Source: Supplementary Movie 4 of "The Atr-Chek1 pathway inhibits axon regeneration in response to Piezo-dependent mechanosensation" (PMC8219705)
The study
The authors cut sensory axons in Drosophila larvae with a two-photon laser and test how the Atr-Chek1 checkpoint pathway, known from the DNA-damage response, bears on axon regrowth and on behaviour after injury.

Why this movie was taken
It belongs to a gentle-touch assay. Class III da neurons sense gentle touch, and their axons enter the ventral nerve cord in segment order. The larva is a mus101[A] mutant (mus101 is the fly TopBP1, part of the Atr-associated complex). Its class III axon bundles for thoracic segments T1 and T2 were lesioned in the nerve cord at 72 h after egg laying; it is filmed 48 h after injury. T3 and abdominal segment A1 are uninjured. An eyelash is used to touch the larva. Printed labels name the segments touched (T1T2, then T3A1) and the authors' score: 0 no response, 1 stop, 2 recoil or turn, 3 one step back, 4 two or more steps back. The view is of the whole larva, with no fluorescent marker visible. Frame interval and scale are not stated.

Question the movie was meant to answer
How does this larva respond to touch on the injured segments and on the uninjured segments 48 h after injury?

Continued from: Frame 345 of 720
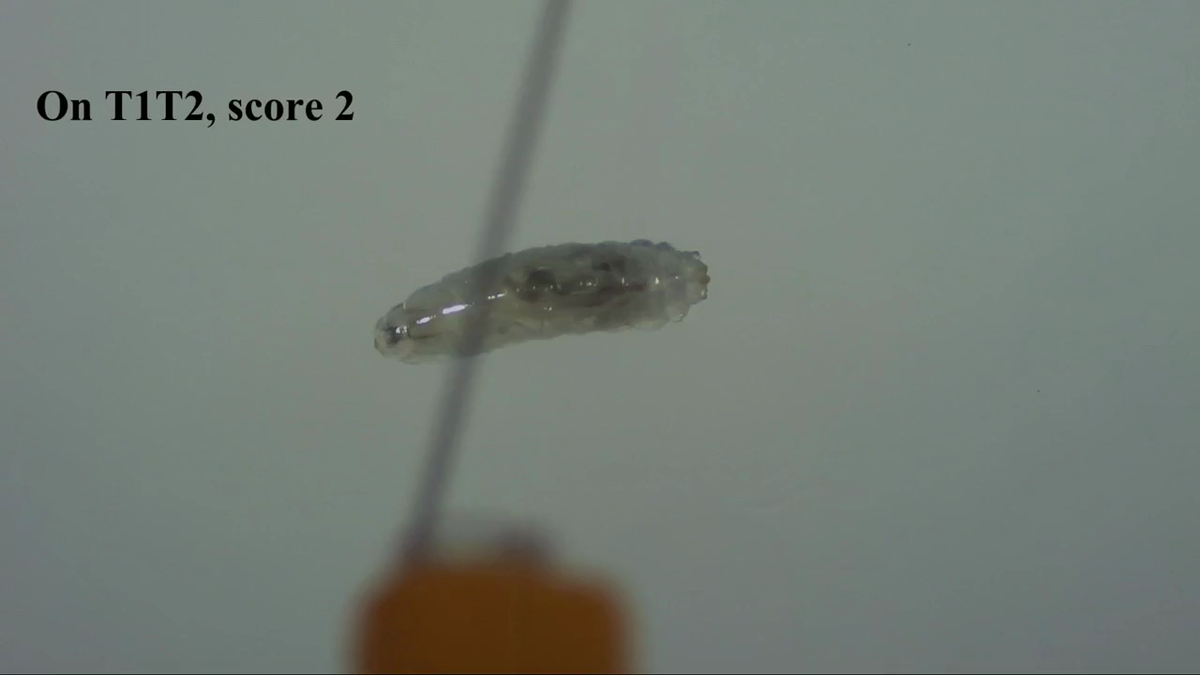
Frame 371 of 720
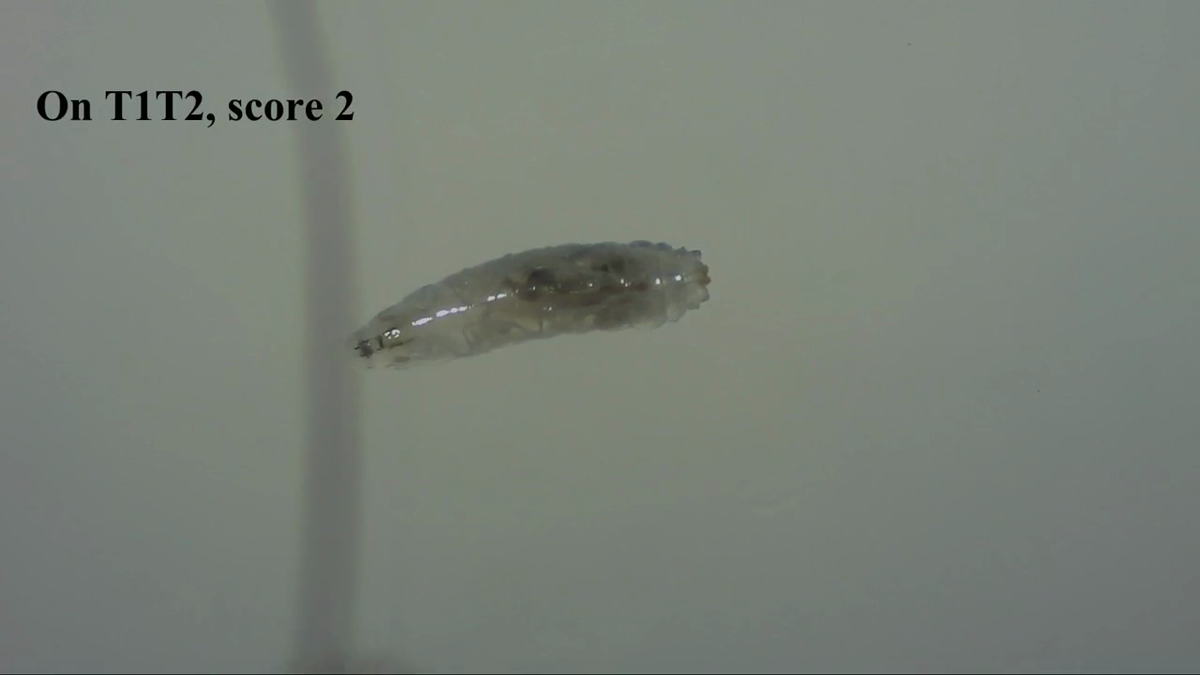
The larva stretches its front end forward while its tail stays anchored, probably the reaching phase of a stride or an exploratory probe. The head gains about one-fourteenth of a body length, nearly all in the first half of the interval, then holds. The mouth hooks lead, emerging from behind the head rim to the very tip as the anterior end narrows, probably because head and pharyngeal muscles protract them while thoracic segments relax and lengthen. The main gut mass stays put and no body-wall wave is clear, so the posterior touch still has not produced sustained crawling.

Late on, the head skeleton changes angle and looks shorter while the tip barely moves, perhaps as the hooks tilt to probe or grip the substrate.

The eyelash passes ahead of the head, back over the thorax, then ahead again. It grows more defocused and dents nothing, so it is probably lifted clear. The lack of recoil therefore says nothing about T1T2 sensation.

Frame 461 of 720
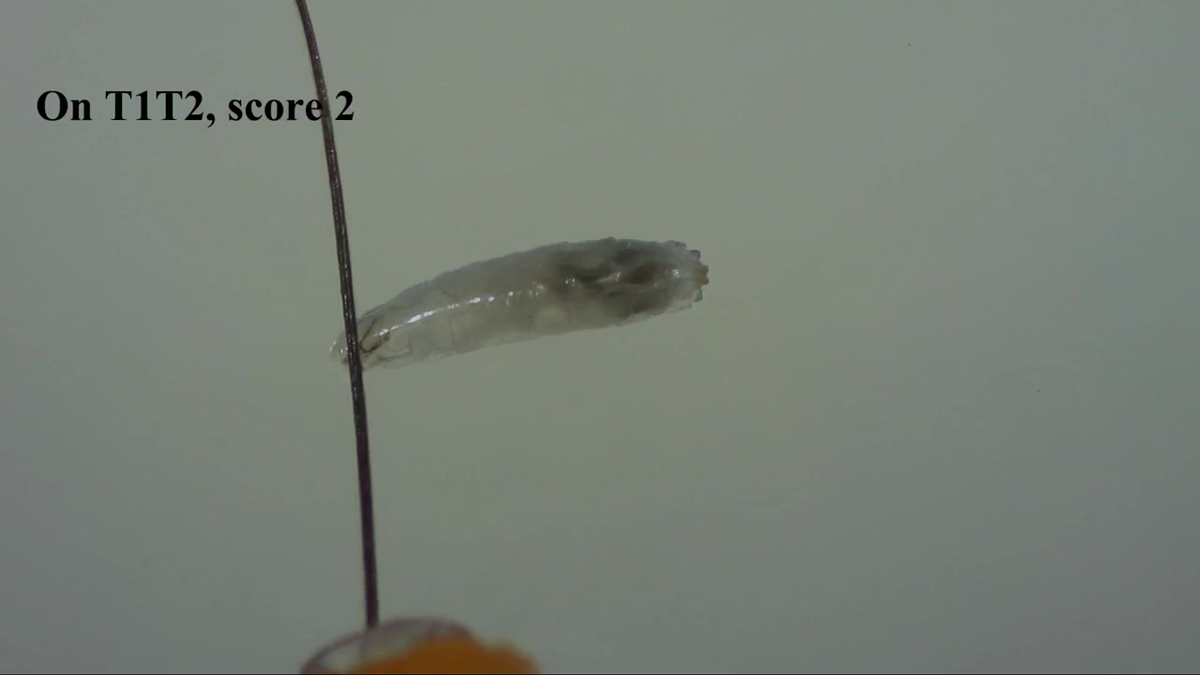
The larva stops reaching, and its viscera and then its mouth hooks move rearward as the eyelash is lowered across its head. Its tail stays nearly anchored, creeping forward by about one-thirtieth of a body length and returning part of the way. The front first extends by about one-twelfth of a body length and the mouth hooks push beyond the hair, so probing continues while the hair is still descending.

As the hair sharpens, the front edge of the main gut mass slides toward the tail by about one-tenth of a body length, leaving the thorax paler. The hooks begin to draw back meanwhile, but lie clearly behind a rim of head tissue only after most of the gut shift is over. Anterior body-wall muscles probably press haemolymph and gut backward while pharyngeal muscles retract the feeding skeleton.

The head tip itself retreats only slightly, so this is not yet a clear recoil, turn or backward step. The gut also slid rearward as earlier strides ended, both without touch and before the first recoil, and by more than it does here. An ordinary end to the reach is therefore more likely than a response to the hair. The hair lies over the head or front of T1, but firm contact is uncertain, and head receptors could contribute.

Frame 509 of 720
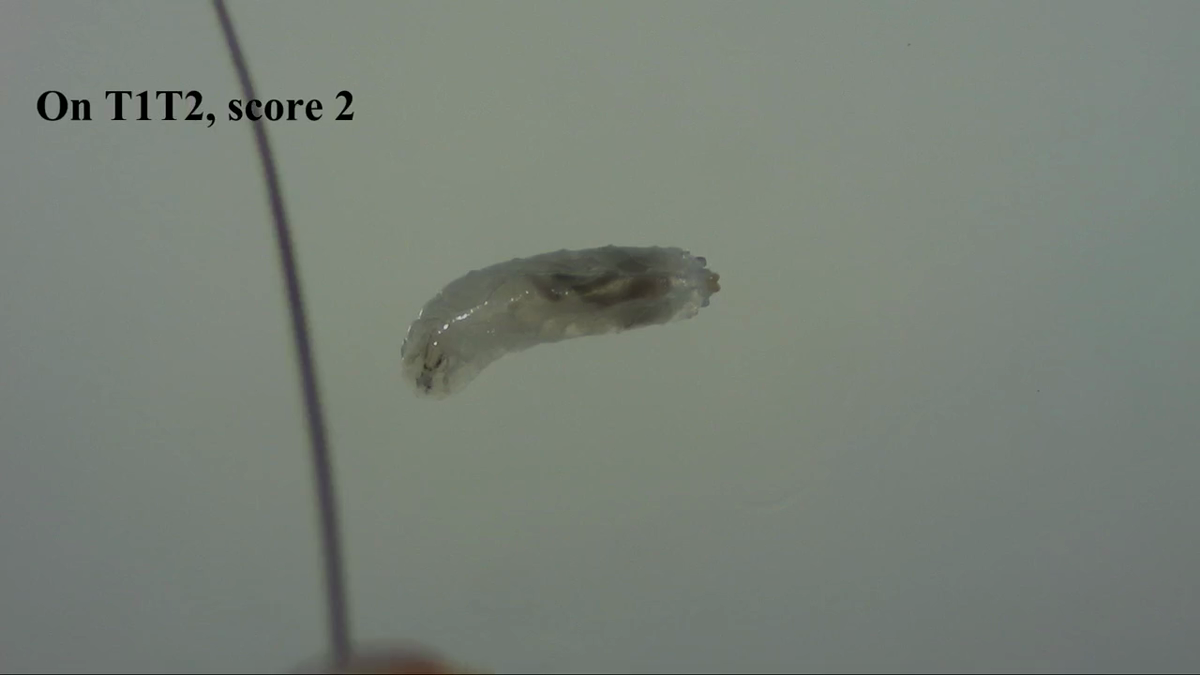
The larva recoils and turns its head, giving the clearest response yet to a touch at the front end and fitting the authors' score of 2. While the sharply focused eyelash still crosses the head, near T1, the tip begins to pull back. The front then withdraws by about one-fifth of a body length, several times the untouched reset, and curls strongly to one side, adding about 18° to the bend it already had. Most of this happens in the first half of the interval, and the bend is then held with the hair lifted.

The tail shifts rearward only slightly and no backward wave is clear, so this is not a full backward step. Anterior muscles probably shorten on both sides first, then contract more on the inner side of the bend.

The same recoil-then-bend order followed the first apparent contact, making chance less likely. The response probably begins with this head withdrawal and not with the earlier gut shift, which also ends untouched strides. Some anterior touch input evidently reaches motor circuits, but regrown axons cannot be separated from spared axons, head receptors or chordotonal organs.

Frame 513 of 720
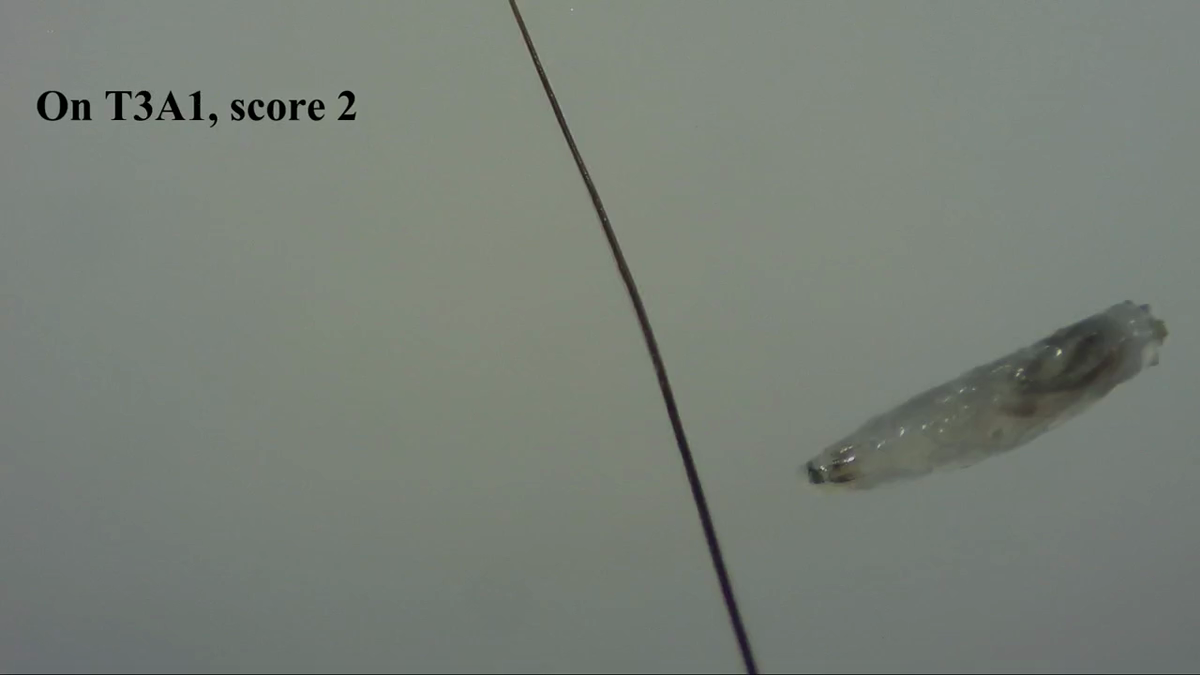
The larva now enters its internal control, a touch on T3 and A1, whose class III axons were never cut. The recording jumps here, so its new position and straight body are not a recovery from the turn. Up to the jump it simply held the recoiled, bent posture.

It is now unstimulated: the body is straight and elongated, the anterior end tapers, and the mouth hooks sit at the very tip. Anterior body-wall muscles are therefore probably relaxed and the head skeleton protracted, as in the reaching phase of a stride, though these few frames cannot show whether it is crawling. The eyelash lies ahead of the head without contact.

The printed score of 2 is the authors' rating, not yet a visible response. If a recoil or turn follows, it will show what intact sensory input evokes in this mutant. Matching scores would suggest similar behavioural output, but the scale is coarse and would not prove T1T2 axon regrowth.

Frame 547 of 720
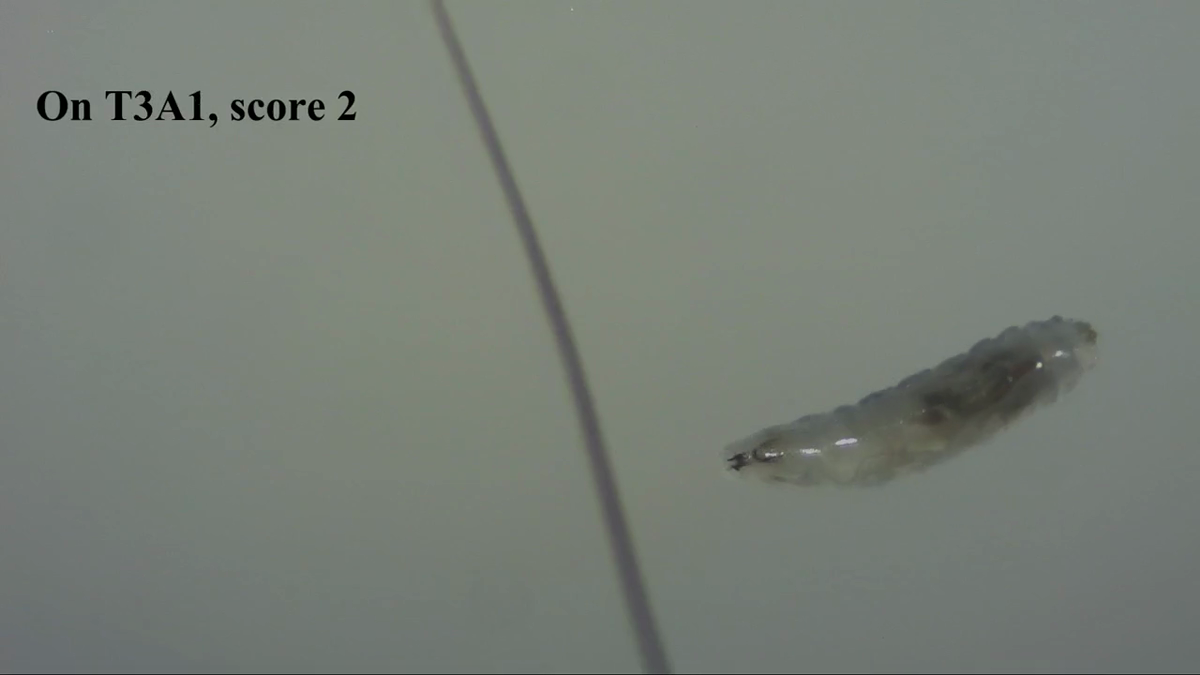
The larva is crawling forward again, so its motor rhythm is running before the T3A1 comparison, which the previous note could not tell. Its front first hardly advances while the mouth hooks withdraw behind a blunt rim of head tissue. Before the hair reaches it, the front third also bends by about 10° to one side, probably exploratory steering, which shows that a shallow bend needs no touch. The hooks then protract to the tip as the head lunges by about one-tenth of a body length, with the tail following. Over the interval both ends gain about one-fifth of a body length. The abdomen finishes with a more scalloped outline, probably because longitudinal muscles are folding the cuticle between segments in a stride.

The lunge brings the mouth hooks beneath the eyelash, but the head keeps advancing as the hair defocuses and moves away ahead of it. Contact was probably absent or too light to interrupt crawling. The hair never reaches T3 or A1, so this is baseline locomotion; the scored recoil or turn has yet to appear.

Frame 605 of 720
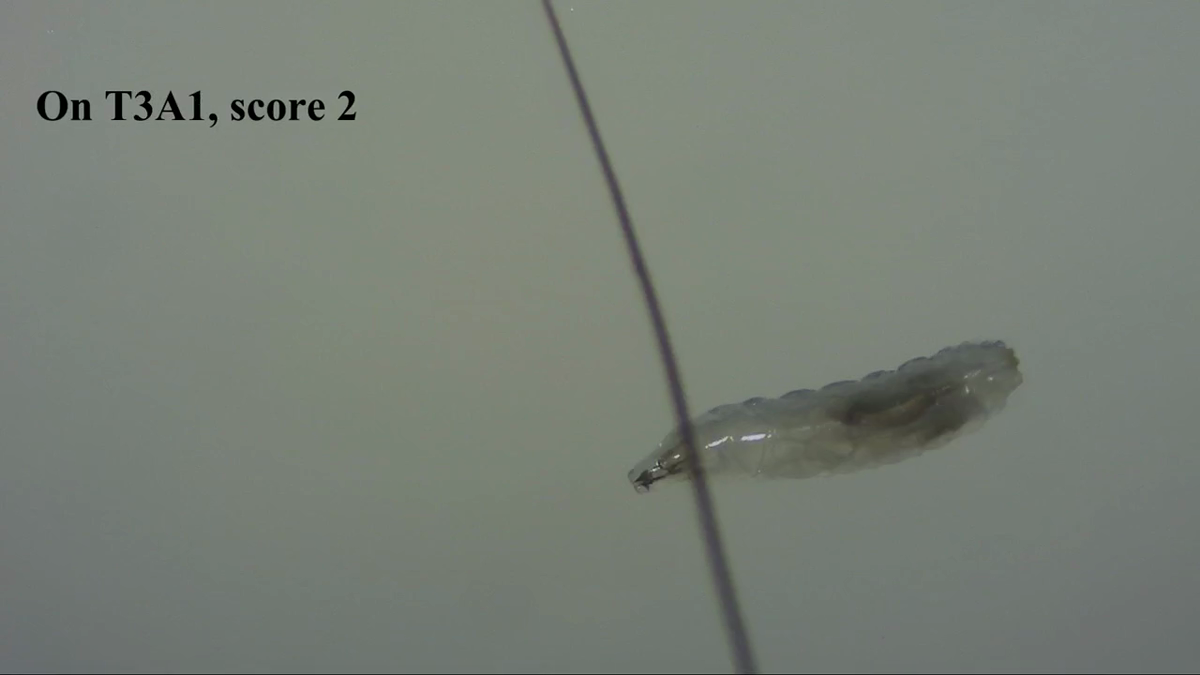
The larva completes another forward stride and carries its thorax beneath the eyelash, so the T3A1 touch is being set up but has not clearly happened. After a small initial advance, travel nearly halts while the mouth hooks withdraw behind a blunt head rim, the same reset seen before earlier lunges. The hooks then protract, the head stretches thin, and the tail follows. The front gains about one-quarter of a body length and the tail about one-fifth, mostly late, as expected of a tail-to-head contraction wave.

As the larva passes under the nearly stationary hair, its head bends to one side. This is probably exploratory steering, because both ends keep advancing without recoil or stopping, but light contact with the head could have prompted it.

The hair ends sharper, about one-seventh of a body length behind the tip, probably over T1 or T2. If it touches now, injured segments could contribute to the response; intact T3A1 input cannot yet be judged.

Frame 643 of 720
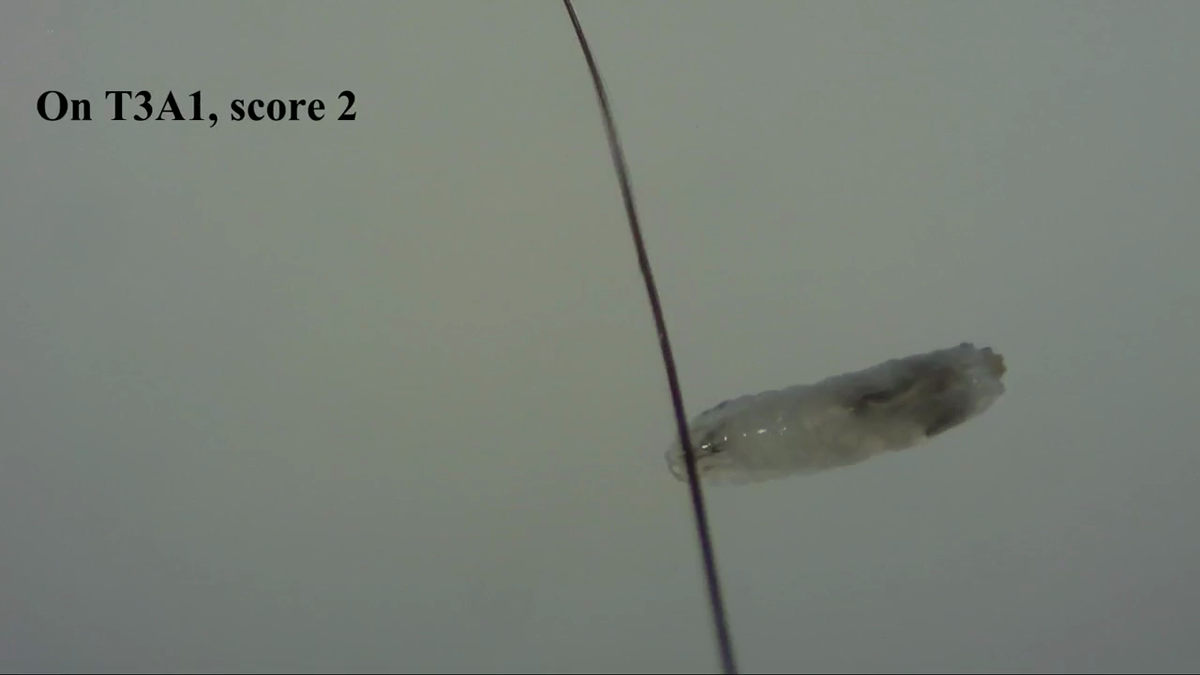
The larva recoils from a touch that now lies close to its uninjured T3A1 segments. Its stride ends first: the tail gains only a little and then anchors, while the head makes a last small reach with the mouth hooks at the tip. The eyelash meanwhile sharpens and moves back to about one-quarter of a body length behind the tip, probably over T3 or the T3–A1 border. It then kinks where it crosses the body, the best evidence of firm contact so far.

Only then does the front pull back quickly, by about one-seventh of a body length, with the hooks withdrawn behind a clear, blunt head rim. The tail barely shifts, so anterior muscles are probably shortening on both sides without a backward step. No turn is visible; the front instead loses part of the shallow bend it carried into the touch.

The withdrawal so far is at least as large as the first anterior one, consistent with the equal score of 2. Intact class III input probably contributes, but chordotonal organs and neighbouring T2 endings may also have been stimulated.

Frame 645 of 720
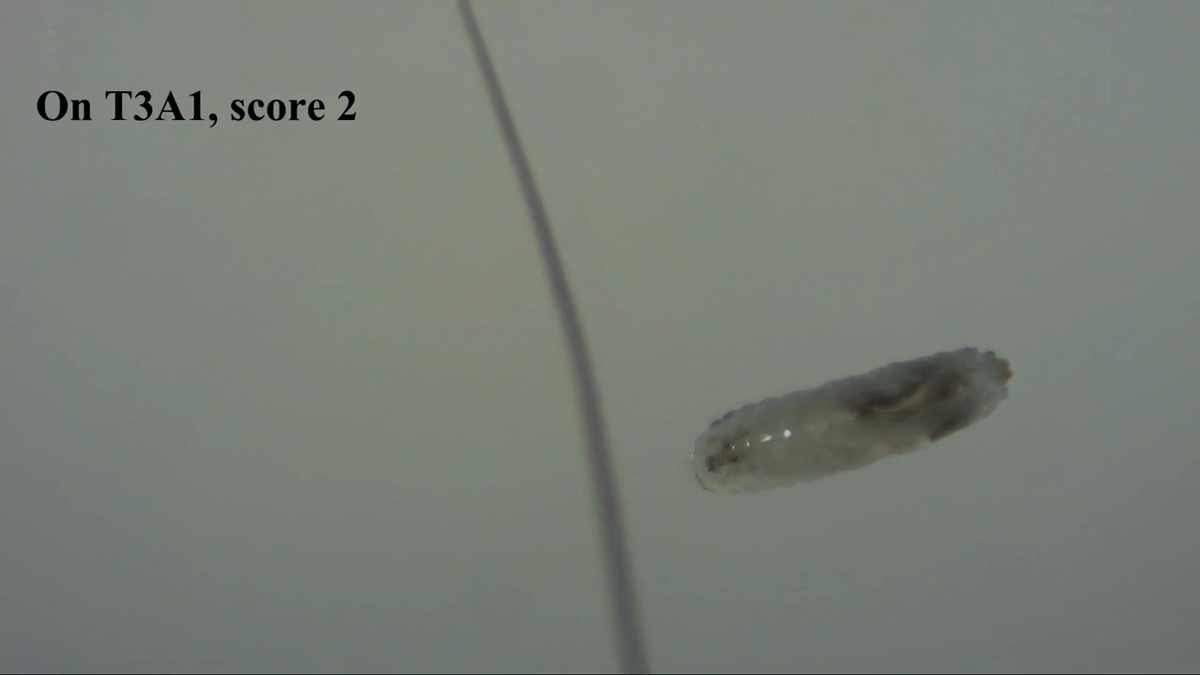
The larva completes its recoil from the T3A1 touch, pulling its front back by about another one-fourteenth of a body length with no head turn. The withdrawal is over almost at once, while the eyelash lifts away toward the front. Because the hair moves opposite to the larva, it is not dragging the head back, which favours active withdrawal. The clear head rim becomes rounder and closer to the mouth hooks, so head and thoracic muscles are probably still shortening on both sides. The tail shifts rearward only minimally and no backward wave is clear, so this remains a recoil rather than a step.

The total withdrawal is now about one-fifth of a body length, matching the larger anterior recoil. As the thorax slid back, the hair came to lie over the head, so intact T3A1 input may have started the response while T1T2 or head receptors added to it.

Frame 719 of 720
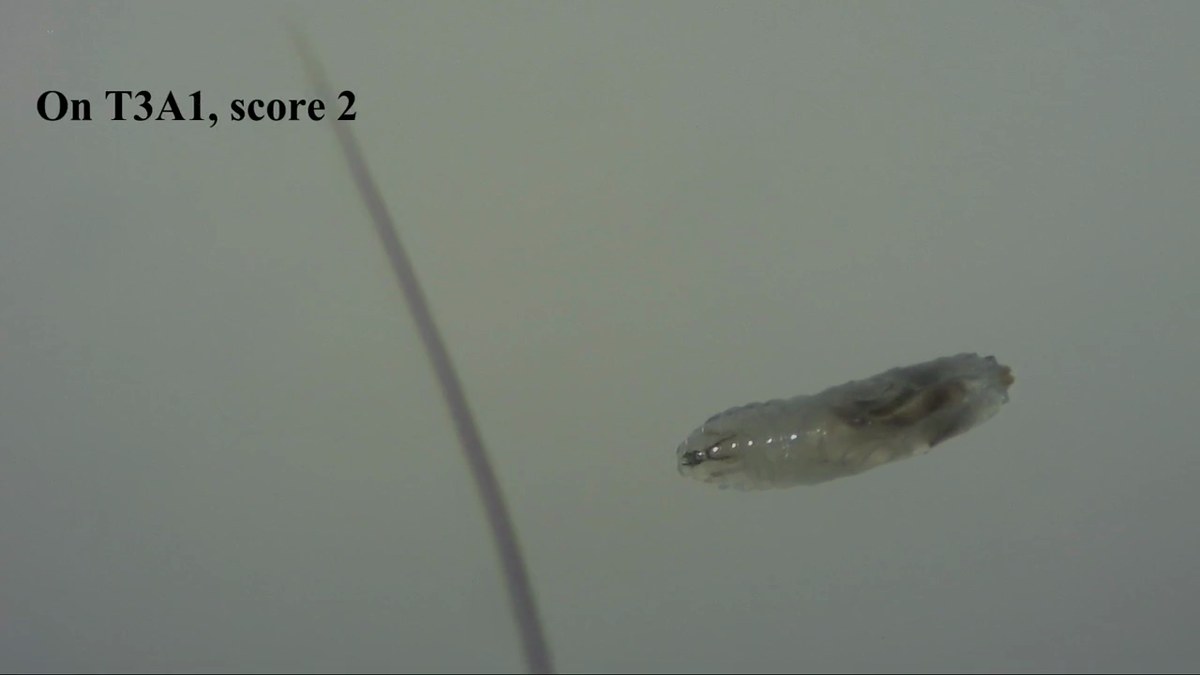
The larva stays stopped after its T3A1 recoil and slowly relaxes, taking up a shallow head bend but making no backward step and not resuming its crawl. The mouth hooks first protrude to the tip, while the head hardly moves lengthwise and the front third bends by about 8° to one side. The front then creeps forward by about one-twentieth of a body length. The tail stays anchored and the anterior end narrows, so head muscles are probably protracting the hooks while the shortened thoracic segments lengthen again. With the eyelash clear throughout, this slow recovery is internally driven.

The bend is as shallow as the one after the first anterior recoil, and it restores roughly the curve the larva had before this touch, so it may be a return to posture and not a turn.

A held recoil without retreat fits a score of 2. The injured-side touches gave the same score, with a pronounced turn after the second, so this mutant shows no obvious deficit at T1T2 relative to T3A1. That is consistent with restored touch function. However, this movie has no test soon after injury and no injured control larva, and spared axons, chordotonal organs or neighbouring receptors remain possible sources, so axon regrowth must be judged by imaging the axons.

